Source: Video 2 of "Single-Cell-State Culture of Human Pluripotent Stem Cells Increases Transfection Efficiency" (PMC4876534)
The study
The authors grow human embryonic and induced pluripotent stem cells as dispersed single cells rather than tightly packed colonies, add plasmid DNA or mRNA with nonliposomal transfection reagents, and test gene transfer and gene editing.

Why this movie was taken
Videos 1 and 2 accompany the comparison of DNA and mRNA transfection. The file has no specific caption; from the order in the text this is probably the mRNA movie, but DNA cannot be excluded. The cells are probably the embryonic line H1 on Pluripro MATRIX-coated plastic; neither is stated for this file. The nucleic acid encodes eGFP, so green reports eGFP protein made in a cell; grey is the transmitted-light image. Single panel, green overlaid on grey. The red clock runs from 0:00 to 23:45, read as hours:minutes; whether zero is the moment of transfection is not stated. About 276 frames, roughly 5 min apart if evenly spaced. No scale bar.

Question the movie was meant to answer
Does eGFP fluorescence appear after transfection, when, in which cells, and how does its brightness compare from cell to cell?

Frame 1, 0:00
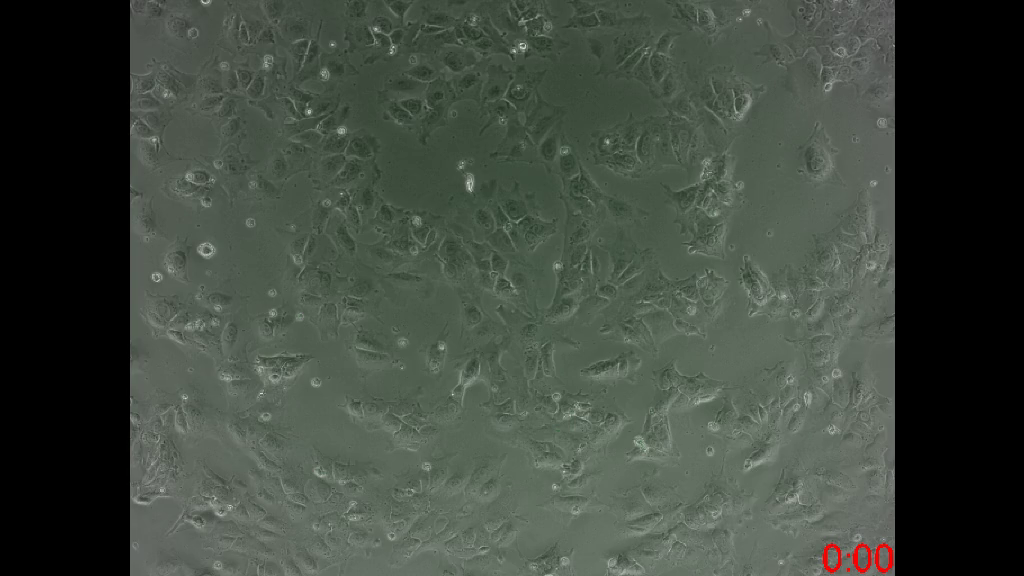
Human pluripotent stem cells are growing here as a dispersed monolayer: flat, spread cells with thin, pointed margins sit alone or in loose groups, with bare substrate between them. Dispersal probably helps gene delivery, because more of each cell's membrane is exposed than in a compact colony. Nonliposomal reagents package nucleic acid into particles that cells generally take up by endocytosis, and only the fraction escaping the endosome is useful. Ribosomes can translate mRNA directly in the cytoplasm, whereas plasmid must first reach the nucleus, often aided by nuclear envelope breakdown at mitosis, and be transcribed. The eGFP chromophore then has to mature, so fluorescence lags behind protein synthesis. The movie tests when this output appears, in which cells, and how unequally.

At 0:00 no cell shows clear eGFP. The diffuse signal also covers cell-free substrate, so it is mostly background; a few thinly spread cells near the centre look marginally brighter, which could be very early eGFP but is not convincing. Most cells are attached and look healthy, with visible nuclei and bright borders where neighbours meet. Scattered round, refractile bodies are probably mitotic, dying or loosely attached cells plus debris, which one frame cannot separate.

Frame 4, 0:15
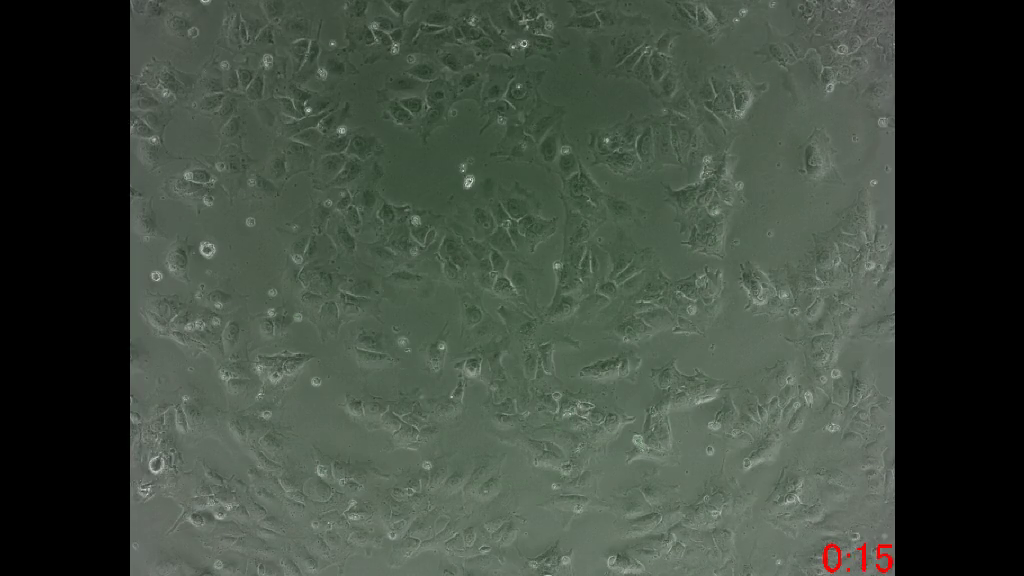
The cells have not yet produced eGFP that stands out from background. The diffuse signal has risen slightly around the centre, but it rises just as much over bare substrate, so it does not report protein made in cells. The marginally brighter cells noted at 0:00 do not stand out now, which weakens the idea that they were early expressers. If nucleic acid has been delivered, it is probably still in endosomes, or its product is too scarce or immature to detect.

The cells themselves are active. One cell below the centre, drawn out into thin tails at 0:00, has pulled in and become compact and bright. Near the lower left edge, a large, round, refractile cell has appeared among spread neighbours. Such rounding follows loss of adhesion and cortical contraction, as in mitotic entry; detachment or early death would look similar until a cell divides or respreads. Most neighbours keep their positions and contacts, so there is no widespread acute toxicity.

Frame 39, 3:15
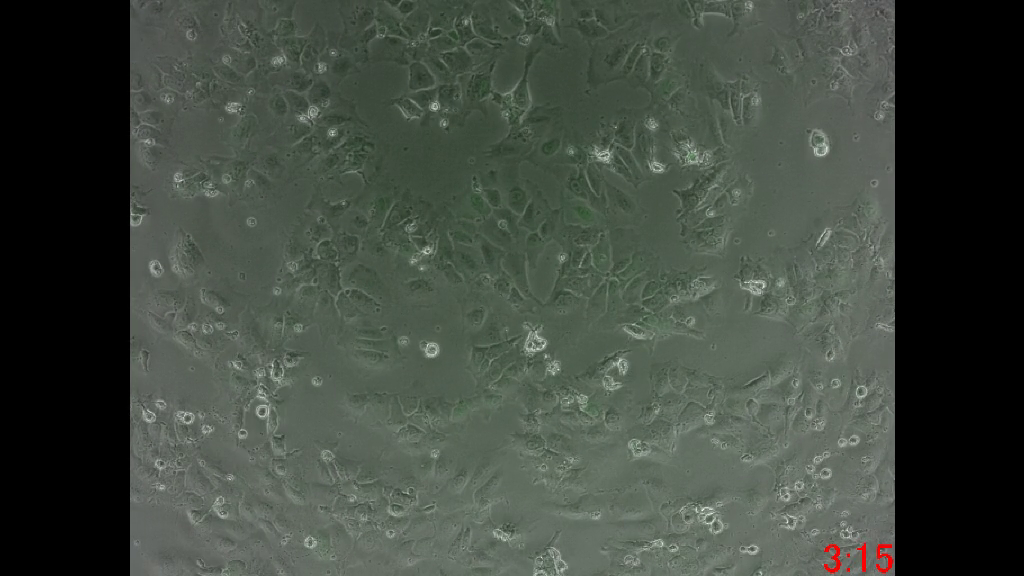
The first cells are now making detectable eGFP. Between 1:00 and 2:15 a few spread cells around the centre look faintly brighter than bare substrate, but this excess comes and goes; from about 2:45 it holds and grows, and by 3:15 several cells clearly exceed both their neighbours and the substrate, while the diffuse background has fallen. The signal therefore comes from protein in those cells. Adjacent cells differ, probably because they received different amounts of usable nucleic acid. Onset this early fits mRNA translated directly in the cytoplasm, but the unknown transfection time leaves plasmid possible. Weaker signal toward the edges may partly reflect uneven illumination.

More cells have also rounded up, especially in the lower and peripheral regions, and round, refractile bodies have become nearly twice as common as at 0:00. An isolated flat cell at the right was round by 1:15 and is two-lobed at 3:15, suggesting division, although blebbing could look similar. Irregular, bright clusters below the centre look more like retracting or dying cells, so the earlier reassurance about toxicity is now less secure; most cells remain spread.

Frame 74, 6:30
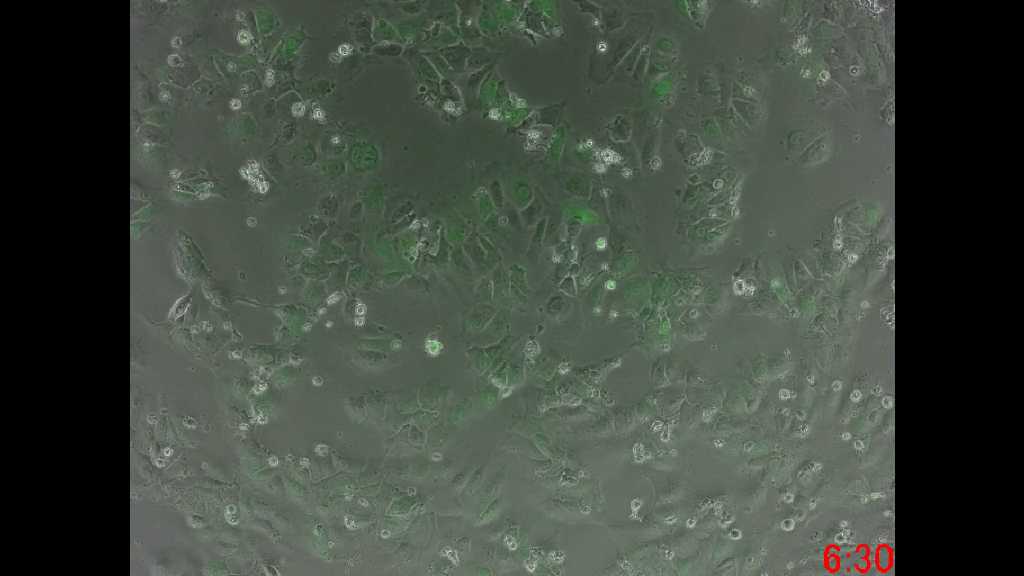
EGFP is now accumulating across much of the population. Cells that were barely positive at 3:15 brighten steadily, and many others have crossed the detection limit, including some near the edges, while bare substrate stays dim. Continued translation plus chromophore maturation probably outpaces loss of this stable protein. Many cells are weakly positive and a few strong, such as the flat cell right of centre. This broad, gradual rise fits mRNA better than plasmid, but does not prove it.

Two cells near that bright one round up, the first by 4:45 and the second by 5:45, then become small and intensely bright. They are probably dying, and their brightness partly reflects protein packed into a thicker, smaller body. A rounded cell lower down also gains eGFP without respreading.

The isolated two-lobed cell flattens from 3:45 and by 6:30 is two attached cells, each with its own nucleus and a border between them, so it divided after about two hours of rounding. Below the centre, one cluster partly flattens along the substrate but stays ragged, while a round neighbour abruptly loses its refractility between 6:15 and 6:30, as lysed cells do. The rise in round, refractile bodies has levelled off since about 5:00, so the loss looks like an early wave.

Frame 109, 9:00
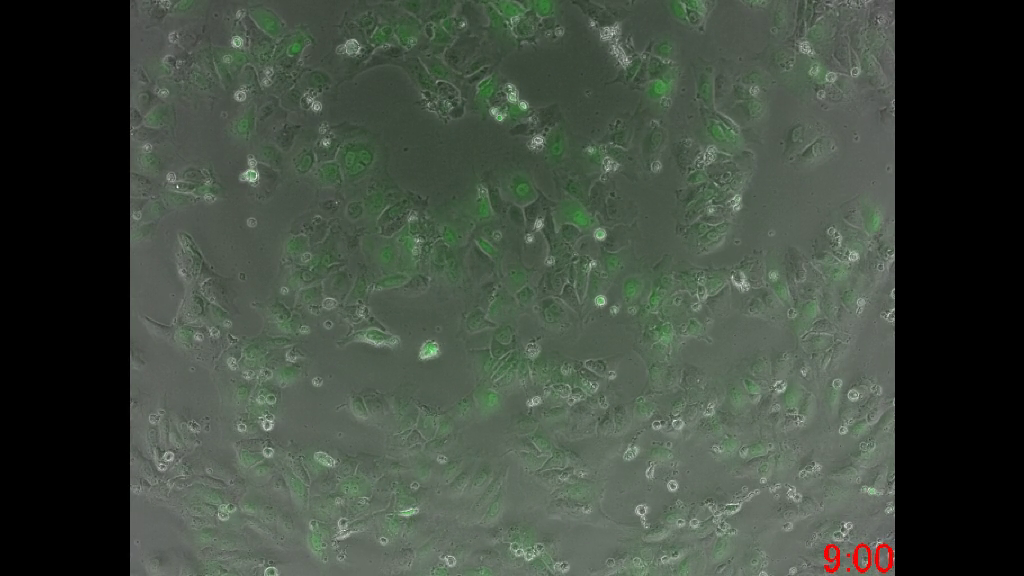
The cells are still making eGFP faster than they lose it, so the spread population keeps brightening while bare substrate stays dim. Flat, attached cells around the centre now have distinctly fluorescent nuclei as well as cytoplasm, as expected for a protein small enough to diffuse through nuclear pores. Positive cells are also more numerous in the lower field, yet weak cells still sit beside strong ones. Neighbours probably began with different functional doses, and continued synthesis is not evening them out.

Shape changes exaggerate some of this inequality. A flat, weakly positive cell below and left of centre starts contracting around 7:00 and becomes a compact, brighter spindle, so part of its gain is probably thickness. Positive cells near the top draw in and are already separate round bodies by 6:45; they are still round at 9:00. Elongated, nearly unlabelled cells to their right are spread at 7:30 but have collapsed into a refractile clump by 7:45, which is beaded by 8:00. Both look more like death than division. The two small, bright cells right of centre never respread, which strengthens the earlier reading that they are dying. Most expressing cells nevertheless remain attached.

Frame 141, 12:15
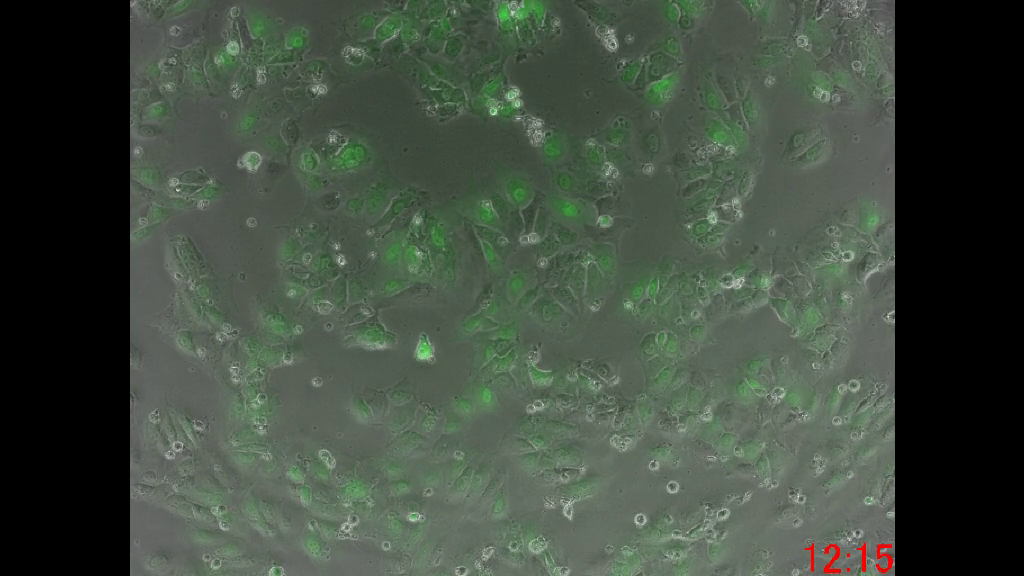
Attached cells are still accumulating eGFP, with steady rather than abrupt gains, and weak cells remain beside strong ones. Expressing cells also still divide: a positive cell in the upper-left group rounds up around 10:30, is compact and bright at 10:45 to 11:00, elongates at 11:15, and by 11:30 has become two positive, flattening bodies on either side of a new boundary. About an hour of rounding followed by two bodies fits mitosis and cytokinesis. The brightness peak is largely thickness, since it fades on respreading.

Rounded cells that do not respread handle their eGFP differently. A round, positive cell left of that group swells and looks paler, but its total signal barely changes, so the protein is being diluted in a larger body rather than lost. The lower of the two small, bright cells right of centre instead loses most of its eGFP between 11:00 and 11:45 and shrinks to a dark remnant, while the upper one stays bright. Its membrane has probably failed, releasing soluble eGFP, which strengthens the case that it was dying. By contrast, the compact, bright cell below and left of centre draws out a tapered end, and its neighbour that contracted around 7:00 has spread again, so compactness alone does not mean death.

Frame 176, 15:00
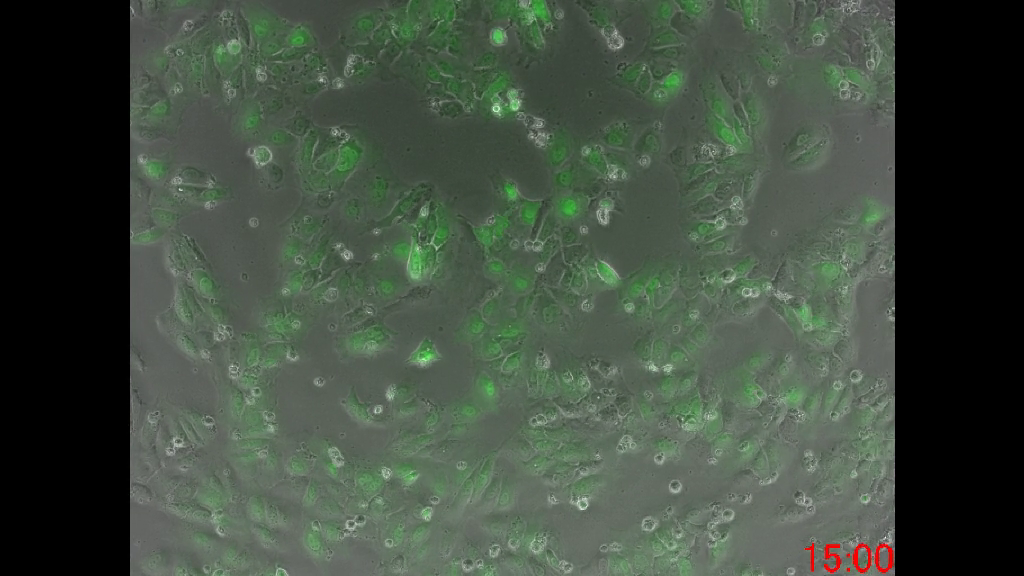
EGFP-positive cells are dividing around the centre, and their sudden brightening reports contraction for mitosis rather than new protein. Of two flat, positive cells just above the centre, the lower draws in by 13:00 and is two bodies at 14:00. The upper, which has one clear nucleus at 13:00, draws in from 13:15, stays compact and intense to 14:00, and is two separate bodies at 14:15. Each pair then spreads. One nucleus before and two cells after make division much likelier than separation of overlapping cells. One cell in the group left of centre narrows from about 14:30 into a bright, sharp-edged spindle, and a positive cell right of centre does so by 14:45, opening a bare gap beside it; both are still contracted at 15:00.

The compact cell below and left of centre flattens and extends several points, confirming that it is viable; its patchy signal probably reflects uneven thickness. Of the small bodies right of centre, the lower remains unlabelled, whereas the upper is displaced as its surroundings retract but keeps paler eGFP. Spread cells brighten at about the same steady rate as since 9:00, so accumulation shows no clear slowing yet.

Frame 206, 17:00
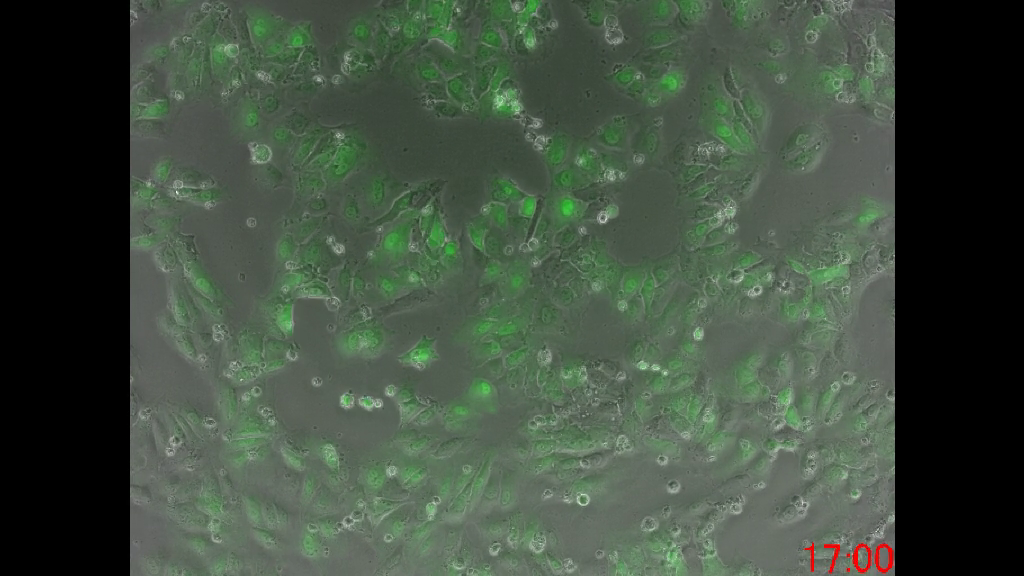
The contracted, expressing cells complete division and share their eGFP between the bodies that spread afterwards. The bright spindle left of centre becomes two bodies at 15:15, which flatten apart by 15:45, and the one right of centre becomes two at 15:30. A cell near the left edge contracts by 15:15, is two bodies at 15:45, and remains two separate spread cells at 17:00, the clearest division here. In the group left of centre, another positive cell draws in from about 16:00 and is two bright bodies at 16:45, one of which is already flattening at 17:00. Contraction for mitosis therefore explains these brief brightness peaks; the signal dims on spreading largely because the cells thin.

A weakly positive cell in the lower-left gap rounds up and looks intensely bright by 16:00 and becomes two similar, positive bodies by 16:30, which also favours division. At 17:00 both are still round, in a row with a small, unlabelled body that was already beside the cell before it rounded. Above them, cells have newly pulled back into an edge that looks taut. Spread cells keep brightening until about 16:30 and then change little, staying unequal, so synthesis and loss are approaching balance.

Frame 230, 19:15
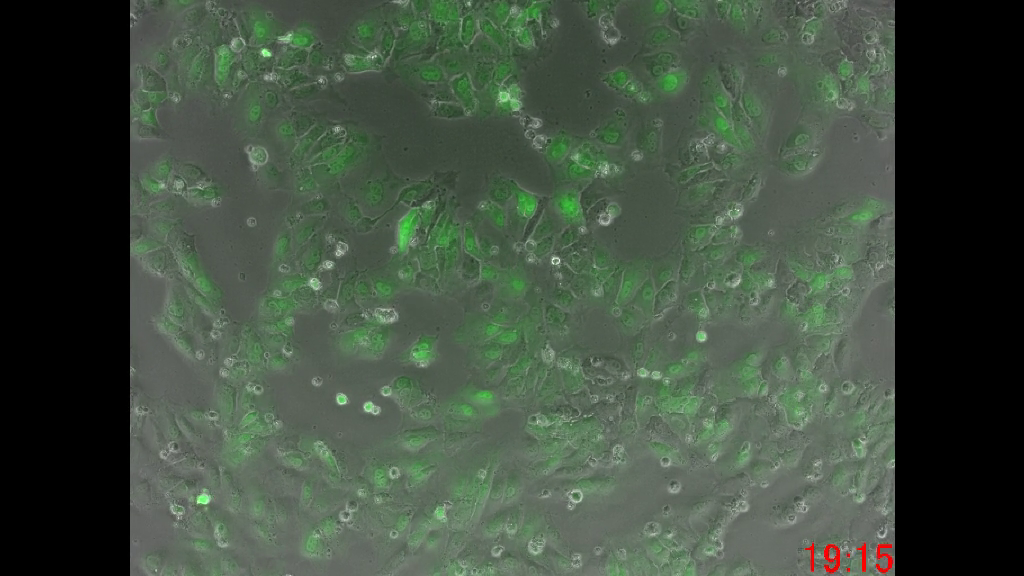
Spread cells show no clear overall gain in eGFP now, so synthesis and loss are probably close to balance, although slow accumulation could be missed. Neighbours remain unequal, and the largest local changes come from cells contracting, mostly to divide. The bright positive cell along the taut margin above the lower-left gap becomes two round bodies at 18:00, which flatten and dim by 18:45 as the margin slackens. A cell beside the gap appears as two rounded bodies at 17:15 and is spread again by 18:15, so it probably divided too. In the group left of centre, one flat, positive cell with a single nucleus narrows into an intense, sharp-edged spindle between 18:30 and 18:45 and stays so at 19:15. A cell in this group did the same before becoming two around 15:15, so this one is probably entering mitosis.

The two positive bodies in the gap, probably daughters, stay round for over two hours, so division did not ensure respreading; both retain eGFP. Two other compact, intense bodies also fail to respread and are probably dying; the one near the lower left collapsed between 17:00 and 17:15, leaving small fragments around it, and the other lies near the upper left. A thin, weakly labelled cell above the gap collapses into a refractile clump by 19:15; its fate is unclear.

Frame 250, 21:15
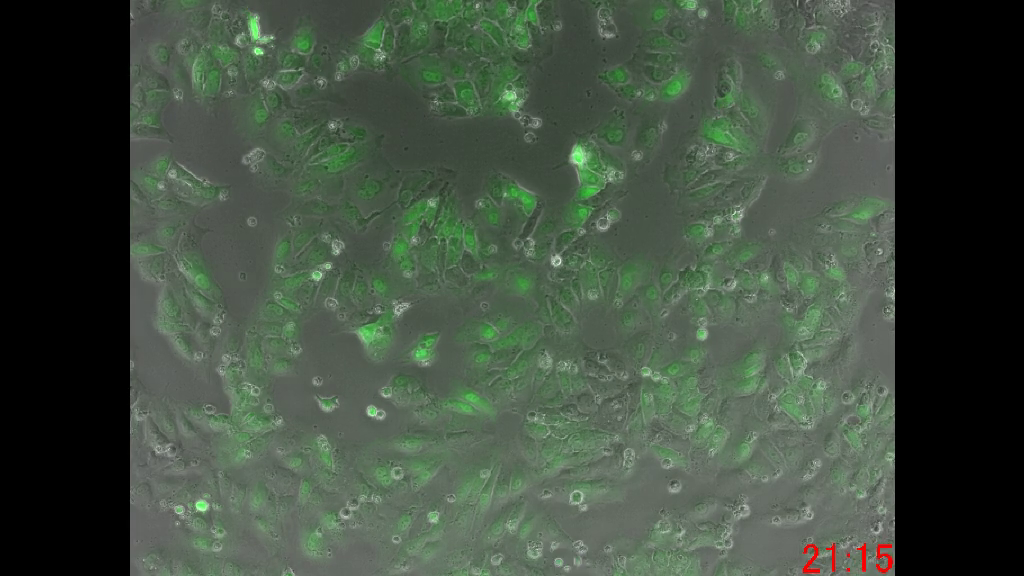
The cells are still dividing and changing shape rather than visibly gaining eGFP, and spread cells remain as unequal as before. The intense spindle left of centre pinches into two at 19:45, and the two bodies flatten by 20:30. Total eGFP in that area changed by less than a tenth from 18:30 to 20:00 while its peak nearly doubled and then fell, so the brightness was mainly thickness. Just right of centre, a bright cell that had one nucleus becomes two positive bodies at 20:00, which flatten by 20:30, and a narrow positive cell near the upper left becomes two at 20:15. Beside the gap margin right of centre, a neighbouring flat cell is compact and intense by 20:45 and still so at 21:15. Another cell near the upper left contracts abruptly at 21:00 into a long, ragged body, which looks less like mitosis. Above the lower-left gap, a flat cell draws into a taut, pointed shape, probably through actomyosin tension between remaining adhesions.

The swollen round cell left of the upper-left group, which had held its eGFP for hours, loses most of it between 20:15 and 20:30 and collapses, as expected if its membrane ruptured. One of the round daughters in the lower-left gap puts out points from about 20:15 and is more spread and dimmer by 21:15, so it is probably alive; its sister stays round.

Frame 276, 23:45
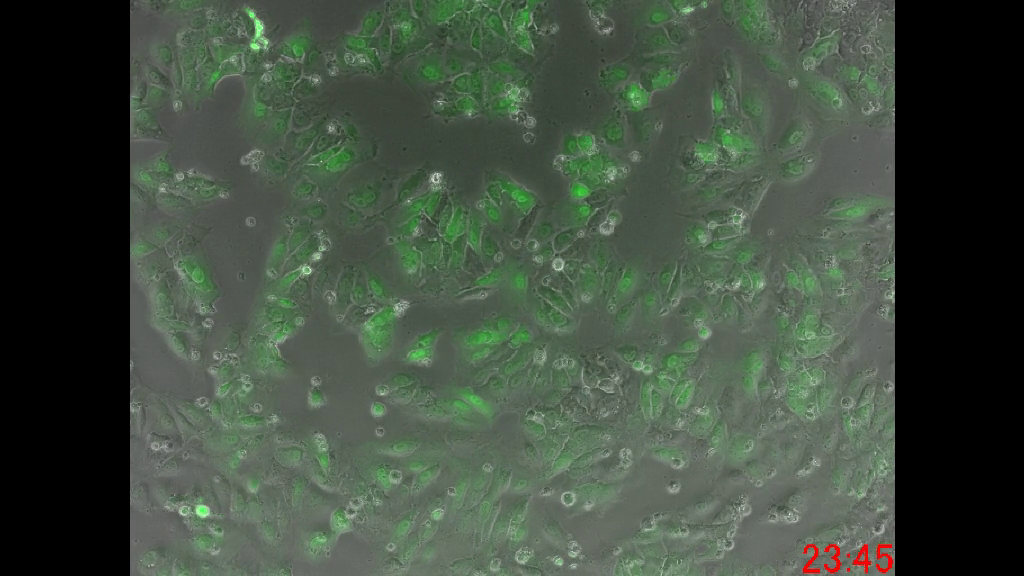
The cells end the movie with eGFP widespread, unequal and near balance: spread cells show no clear overall gain, while division and other shape changes still drive the sharp local ones. At the gap margin right of centre, the compact, intense cell becomes two bright bodies by 21:30, which flatten and dim by 22:30, good evidence for division because it had one nucleus when flat. A flat cell at upper right draws to a point by 22:15, becomes two bright bodies at 23:15, and both are starting to flatten by 23:45, so expressing cells are dividing to the end. The taut cell above the lower-left gap relaxes by 22:00. A concave, probably tension-bearing margin forms at upper left, and the long, ragged body there stays intense without respreading.

In the lower-left gap, the positive and unlabelled round bodies separate. The positive one broadens and looks dimmer, but its total eGFP barely changes, so it has not clearly leaked. Its sister has lost its points and is small again, so the fate of both is uncertain. Early onset and the broad, gradual rise still favour mRNA, which in other cells expresses earlier and more uniformly than plasmid (PMC4169511); differences in usable dose probably explain much of the lasting inequality.

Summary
Dispersed human pluripotent stem cells take up packaged nucleic acid, translate it and build up fluorescent eGFP, while they keep moving, dividing and sometimes dying. At 0:00 no cell is convincingly positive. A faint excess comes and goes from about 1:00, holds from about 2:45, and is clear in several cells by 3:15. Expression is widespread by 6:30, with eGFP in nuclei as well as cytoplasm by 9:00. The field then brightens at a nearly constant rate until about 16:30, after which it changes little, so synthesis and loss are probably near balance. Loss of translatable template could explain the break, but the movie does not report it. Early onset and the broad, gradual rise favour mRNA, which needs no nuclear entry.

The sharpest brightness changes come from shape. From about 10:30, positive cells repeatedly draw in, become intense within one 15 min image interval, appear as two bodies about 30 to 75 min later, and dim as these flatten. This fits division, so expressing cells are still cycling. Round, refractile bodies become about twice as common by 5:00 and then hold steady. Some cells collapse or stay round and are probably dying. Most positive cells remain attached.

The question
The movie answers most of this. eGFP does appear after transfection: it is absent at 0:00, clear in some cells by 3:15, widespread by 6:30 and stronger until about 16:30, while bare substrate stays dim. Positive cells occur throughout the field, mostly spread and attached, including cells in groups and at gap margins. Brightness stays unequal, with weak cells beside strong ones through 23:45. The companion movie differs sharply: few cells are positive at 6:30, they switch on at scattered times, become far brighter and are still increasing at the end. Earlier and more uniform expression is known for mRNA against plasmid in other cells (PMC4169511), so this is very probably the mRNA movie, although neither file states it. The true delay is unknown because time zero may not be transfection. The positive fraction and exact inequality are also uncertain, because illumination is uneven and cell thickness alters brightness.

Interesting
First, several expressing cells enter division without becoming fully round: the cell left of centre stays a long spindle from 18:45 to 19:30 and then pinches in two. Persistent adhesions to neighbours and substrate could hold it stretched. I am confident of the two bodies, less so of the cause. A chromatin marker with an adhesion marker would test it.

Second, rounded cells lose eGFP abruptly but at very different times. One right of centre loses most of it between 11:00 and 11:45; one left of the upper-left group swells, holds its total for hours, then loses most between 20:15 and 20:30; a compact body near the lower left is still intense at 23:45. Membranes may fail suddenly, long after rounding. I am fairly confident; annexin V and a membrane-impermeant dye would date this.

Third, inequality between neighbours persists despite hours of synthesis. It could reflect usable dose, translation capacity or sharing of eGFP and mRNA at division, and I am unsure which. Co-delivering two differently coloured mRNAs, separately packaged, with a nuclear marker for lineage tracing and a volume marker to correct for thickness, would help separate these.

